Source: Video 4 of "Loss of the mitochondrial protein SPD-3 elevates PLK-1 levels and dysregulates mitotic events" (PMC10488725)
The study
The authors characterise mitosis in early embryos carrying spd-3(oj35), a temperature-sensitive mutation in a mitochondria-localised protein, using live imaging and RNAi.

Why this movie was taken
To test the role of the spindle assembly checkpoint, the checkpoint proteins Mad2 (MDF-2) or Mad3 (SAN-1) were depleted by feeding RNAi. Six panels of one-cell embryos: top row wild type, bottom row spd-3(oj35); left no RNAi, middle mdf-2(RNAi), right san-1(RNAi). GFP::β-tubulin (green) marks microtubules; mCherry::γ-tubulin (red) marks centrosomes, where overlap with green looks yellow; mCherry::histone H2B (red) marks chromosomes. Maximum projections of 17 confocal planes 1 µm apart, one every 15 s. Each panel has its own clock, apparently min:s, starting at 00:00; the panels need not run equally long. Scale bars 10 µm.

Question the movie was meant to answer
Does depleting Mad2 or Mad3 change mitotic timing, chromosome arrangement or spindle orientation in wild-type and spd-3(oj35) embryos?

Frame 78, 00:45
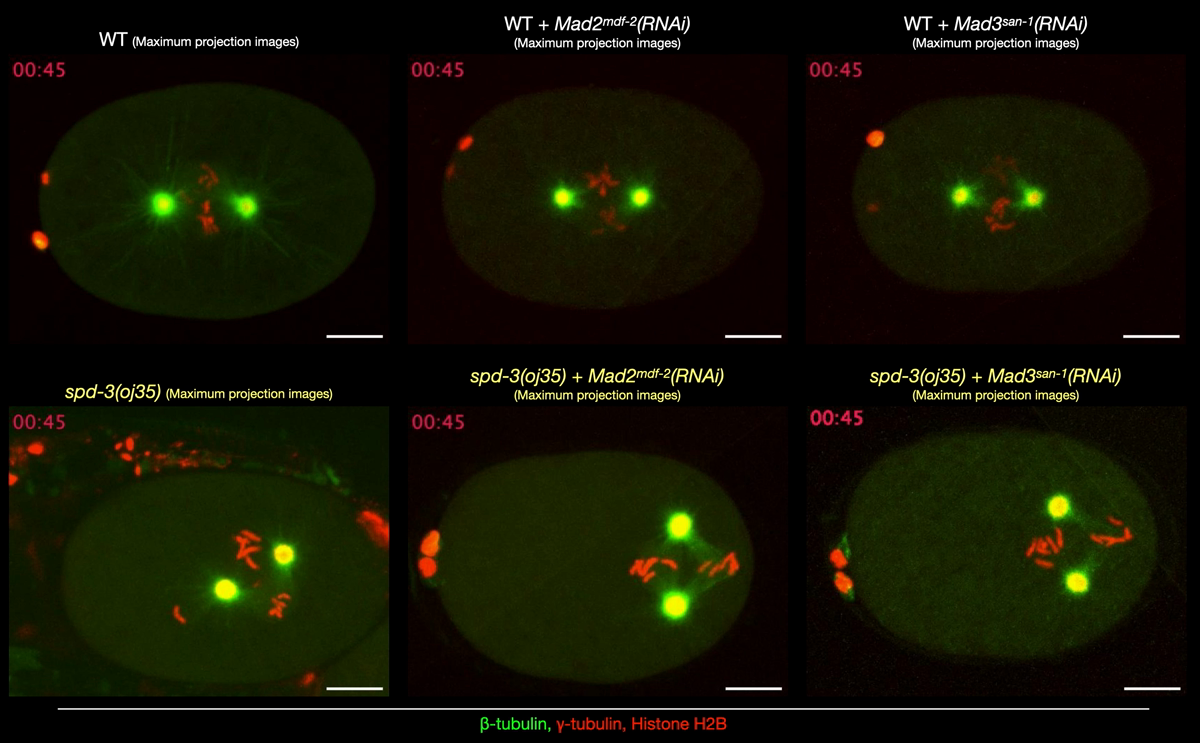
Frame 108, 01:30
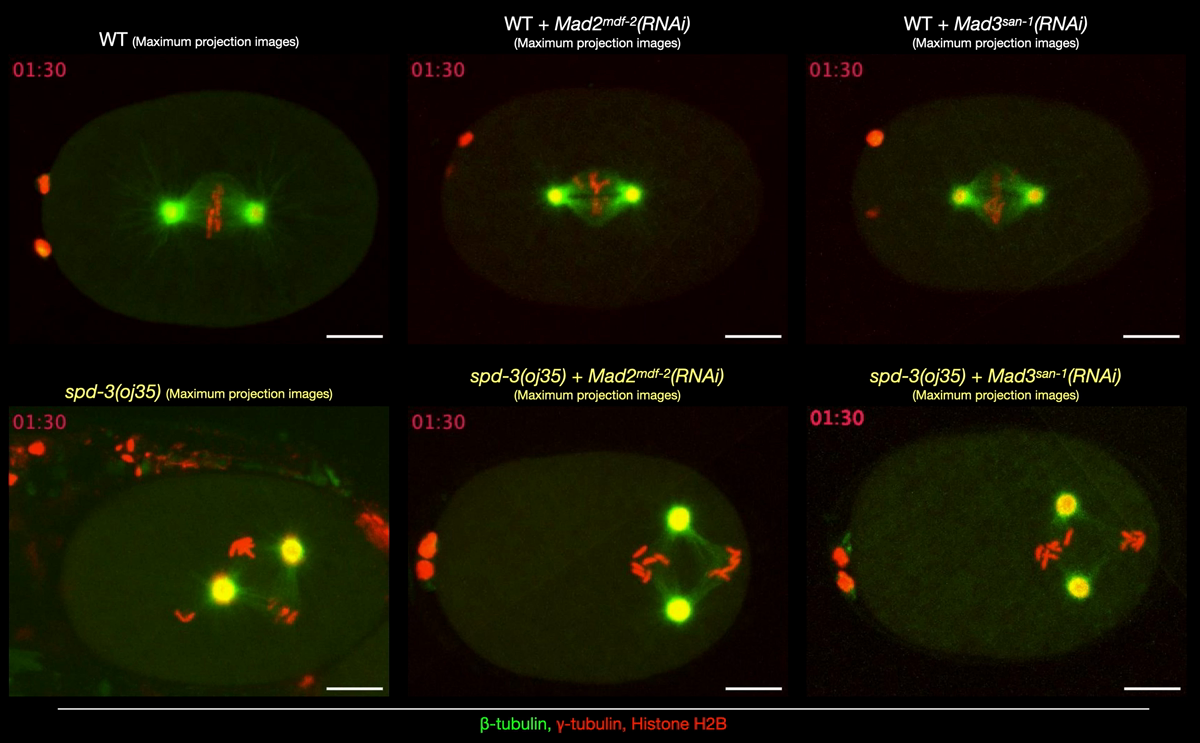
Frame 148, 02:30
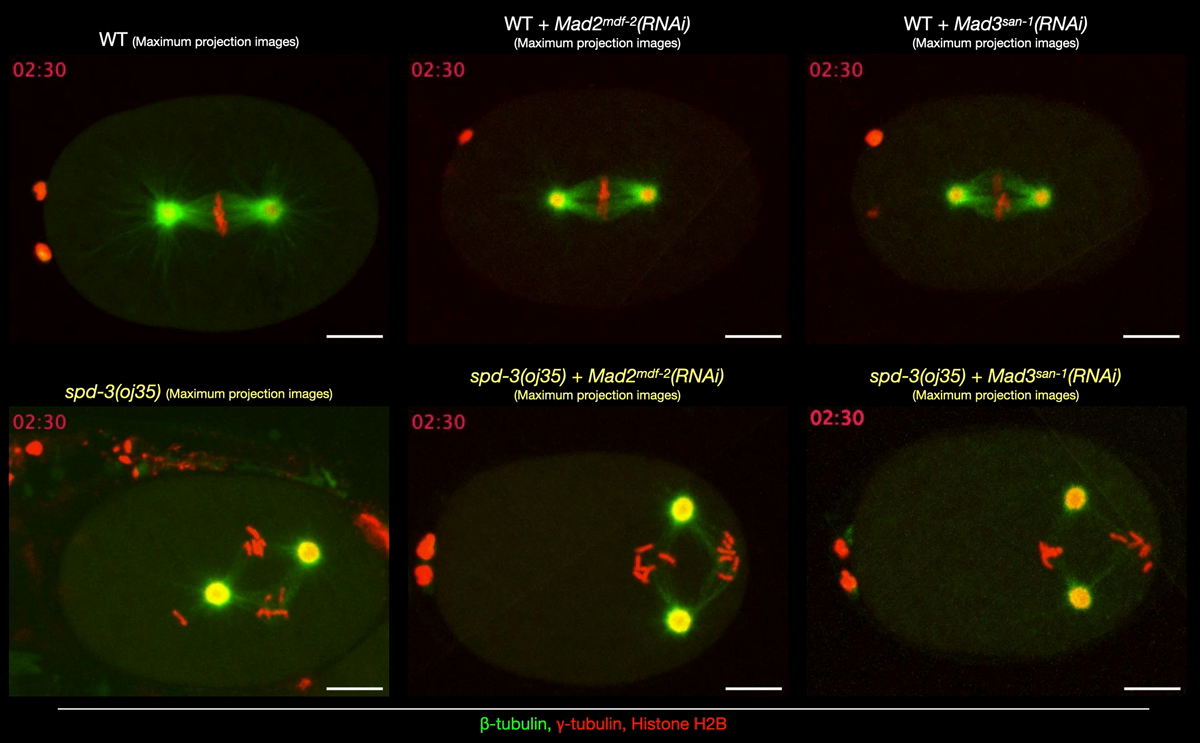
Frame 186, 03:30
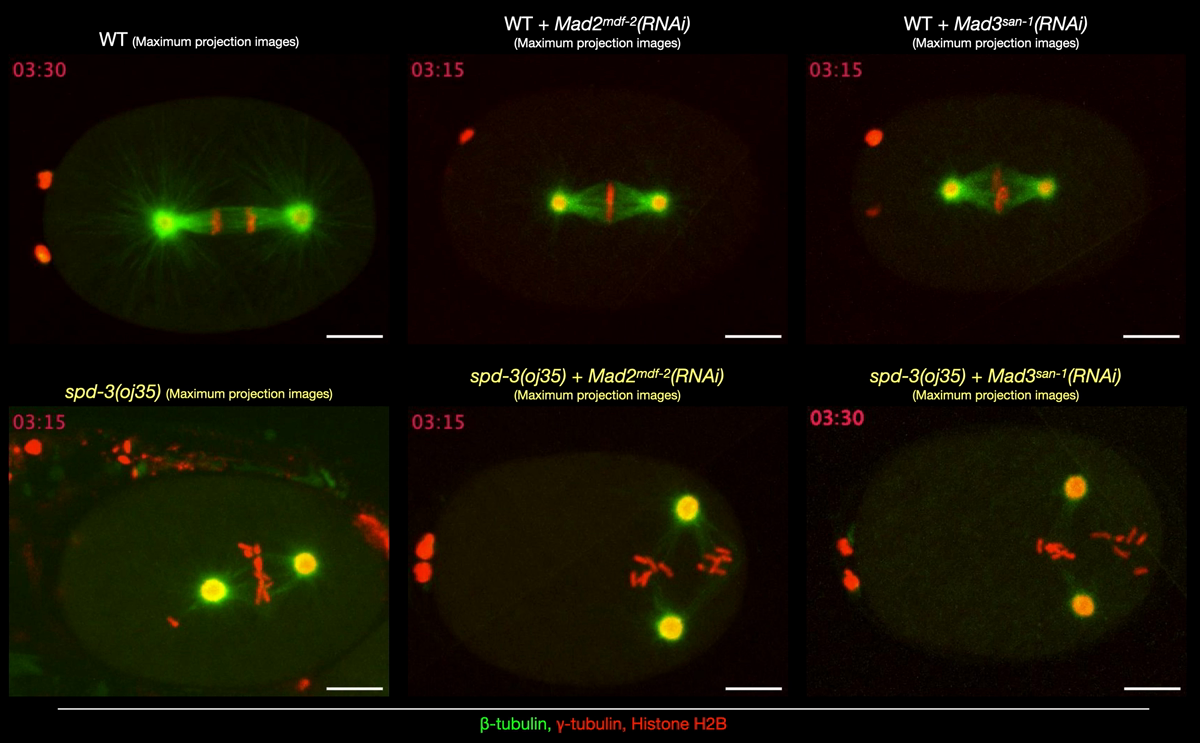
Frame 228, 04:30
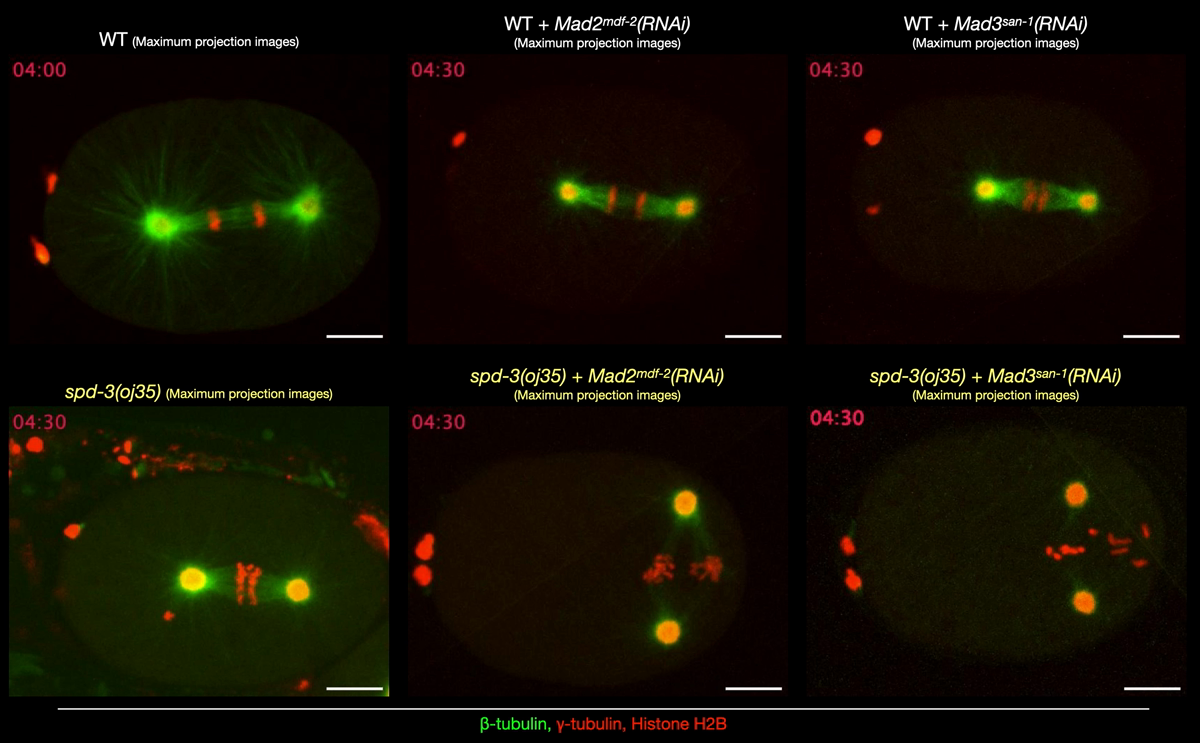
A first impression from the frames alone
A stranded chromosome does not stop anaphase and opens into several bodies as the plate splits. Seen: one H2B body lies off the spindle from early on, stays there while the other chromosomes form a ragged plate, and resolves into several smaller bodies at about 04:45-05:00, as the main plate separates. Known: an unattached kinetochore should signal through Mad2/Mad3, and separase acts throughout the cell. Inference: the signal from one chromosome is too weak in this large cell, the chromosome is mono-oriented with satisfied kinetochores, or the checkpoint is weakened in the mutant. The opening looks like sister release without spindle tension from two poles, a natural readout of cell-wide cohesin loss.

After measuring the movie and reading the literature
Stranded chromosome splits without joining the plate
In one mutant worm embryo (1 of 1 with such a stray), a chromosome-sized body stuck behind one spindle pole never reached the middle of the spindle, yet the cell entered anaphase and the body opened into what look like its two halves at about the same time as the others.

What is missing comes first: one embryo, no kinetochore, Mad2 or cohesin marker, no z-stack. Cause is therefore untested.

The observation holds in 1 of 1 embryo. In the untreated spd-3(oj35) panel one H2B body lies beyond the anterior centrosome in 21 of 21 acquisitions and never joins the plate. It starts outside the haze of both pronuclei, moves out to about 10 um from the pole by 75 s, and returns to about 5 um at 225 s. It holds 8-15% of visible H2B, against 8.3% for one of 12. One chromosome is the simplest reading; two are not excluded by amount.

The plate is intact at 255 s and split at 270 s. The stray is then a compact spot, probably end-on. It opens at 285 s, and at 300 s looks like two roughly parallel bent rods about 1.5 um apart, with plate halves about 5.9 um apart. The fit assumed two bodies, and three local maxima were found, so "two sisters" is an inference. V2 shows the same embryo. Three other mutant movies show no such stray.

The interpretation is partly supported. Sister release without pull from opposite poles fits, since separase is known to act throughout the cell. By eye, the mdf-2(RNAi) mutant also opens its chromosomes without a plate. "Unattached" is less likely for part of mitosis: tubulin points from the anterior pole to the stray in nine of nine acquisitions from 90 to 210 s. The rod is broadside to the pole at 105-195 s, a window picked afterwards; over all frames the mean angle is only 56 degrees. No clear strand is seen at 255-300 s, so attachment at anaphase is unknown.

Nothing shows a failed checkpoint. Anaphase at about 270 s equals the mutant mean of 272.7 s. The paper finds the delay independent of Mad2 and Mad3, although their loss reduces plate formation. Other worm work describes checkpoint delays rather than this event.

The paper prints this embryo, stray included, in Fig 1D and Fig 2A without comment. Its statement that untreated mutants enter anaphase only after a plate forms needs a qualification for this one embryo: the plate lacked the stray.

Overall this is an unremarked example of a known kind. Scoring more embryos with Mad1/Mad2 and kinetochore markers would test it.

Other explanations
The probabilities overlap because the rivals answer different questions.
1. Two chromosomes or fragments that drifted apart. For: H2B share above 1/12 in seven of nine, up to 14.6%; three maxima at the end. Against: one rod-like body for 225 s, and opening that coincides with the plate. About 10%.
2. Unattached, with a signal too weak in a large cell. For: no clear strand at 255-300 s. Against: strand at 90-210 s. About 30%; can combine with the best reading.
3. Checkpoint weakened by spd-3(oj35) or PLK-1. Against: Mad2 or Mad3 loss cuts plate formation in the mutant from 100% (n=11) to 25% (n=8), so some function remains. Not tested for one kinetochore. About 15%.
4. Rotation from end-on to side view instead of separation. Rotation at 225-270 s is likely and blurs the onset; against it, a rotated single rod would not give two rods with a gap. About 5%.
5. Origin in faulty meiosis, a micronucleus, or ejection at breakdown. spd-3 has meiotic defects, but the movie starts too late to decide.

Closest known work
- Nearest opened: PMC2991249 (passages), cyclin B3 in C. elegans zygotes. Same: unaligned chromosomes in one-cell embryos and a checkpoint-dependent delay. Differs: chromosomes first congress and then move toward a centrosome; segregation is blocked unless the checkpoint is compromised. What is left as new: one body that never congresses and opens in place as the plate splits, in one embryo.
- PMC11022077 (opened), pam-1 zygotes. Same: one-cell delay with segregation errors, and Mad2 loss worsens errors. Differs: bridges, no stray chromosome that splits; Mad2 loss restores timing.
- PMC7290841 (passages). Same: cites worm work linking checkpoint strength to kinetochore-to-volume ratio and to cell fate. Differs: whole-cell microtubule poisoning, two-cell embryos.
- PMC6303103, PMC13104992, PMC10003635: listings only, not opened.
Cell-wide separase action is established knowledge. The search was small and limited to open papers.

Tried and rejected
- V2 as a repeat: rejected, same embryo.
- Green signal on the stray as tubulin: rejected, all chromosomes read about 60-85 in green, suggesting bleed-through.
- First ray test against all outward directions: replaced by local flanks; they agree for 90-210 s. The first test also gave 93% at 240 s, where the ray is very short.
- Orientation p value: kept only as a description, since the window was chosen afterwards and frames are not independent.
- Stray opening after the plate: rejected, 15 s sampling and an end-on view hide a small gap.
- Failed checkpoint: rejected as untested; timing equals the mutant mean.
- Proof of 1 of 12 by intensity: not possible in a saturated projection; the values scatter from 8 to 15%.
- Two calls failed on scripting errors (9, 15) and gave no measurements beyond the scale-bar area.

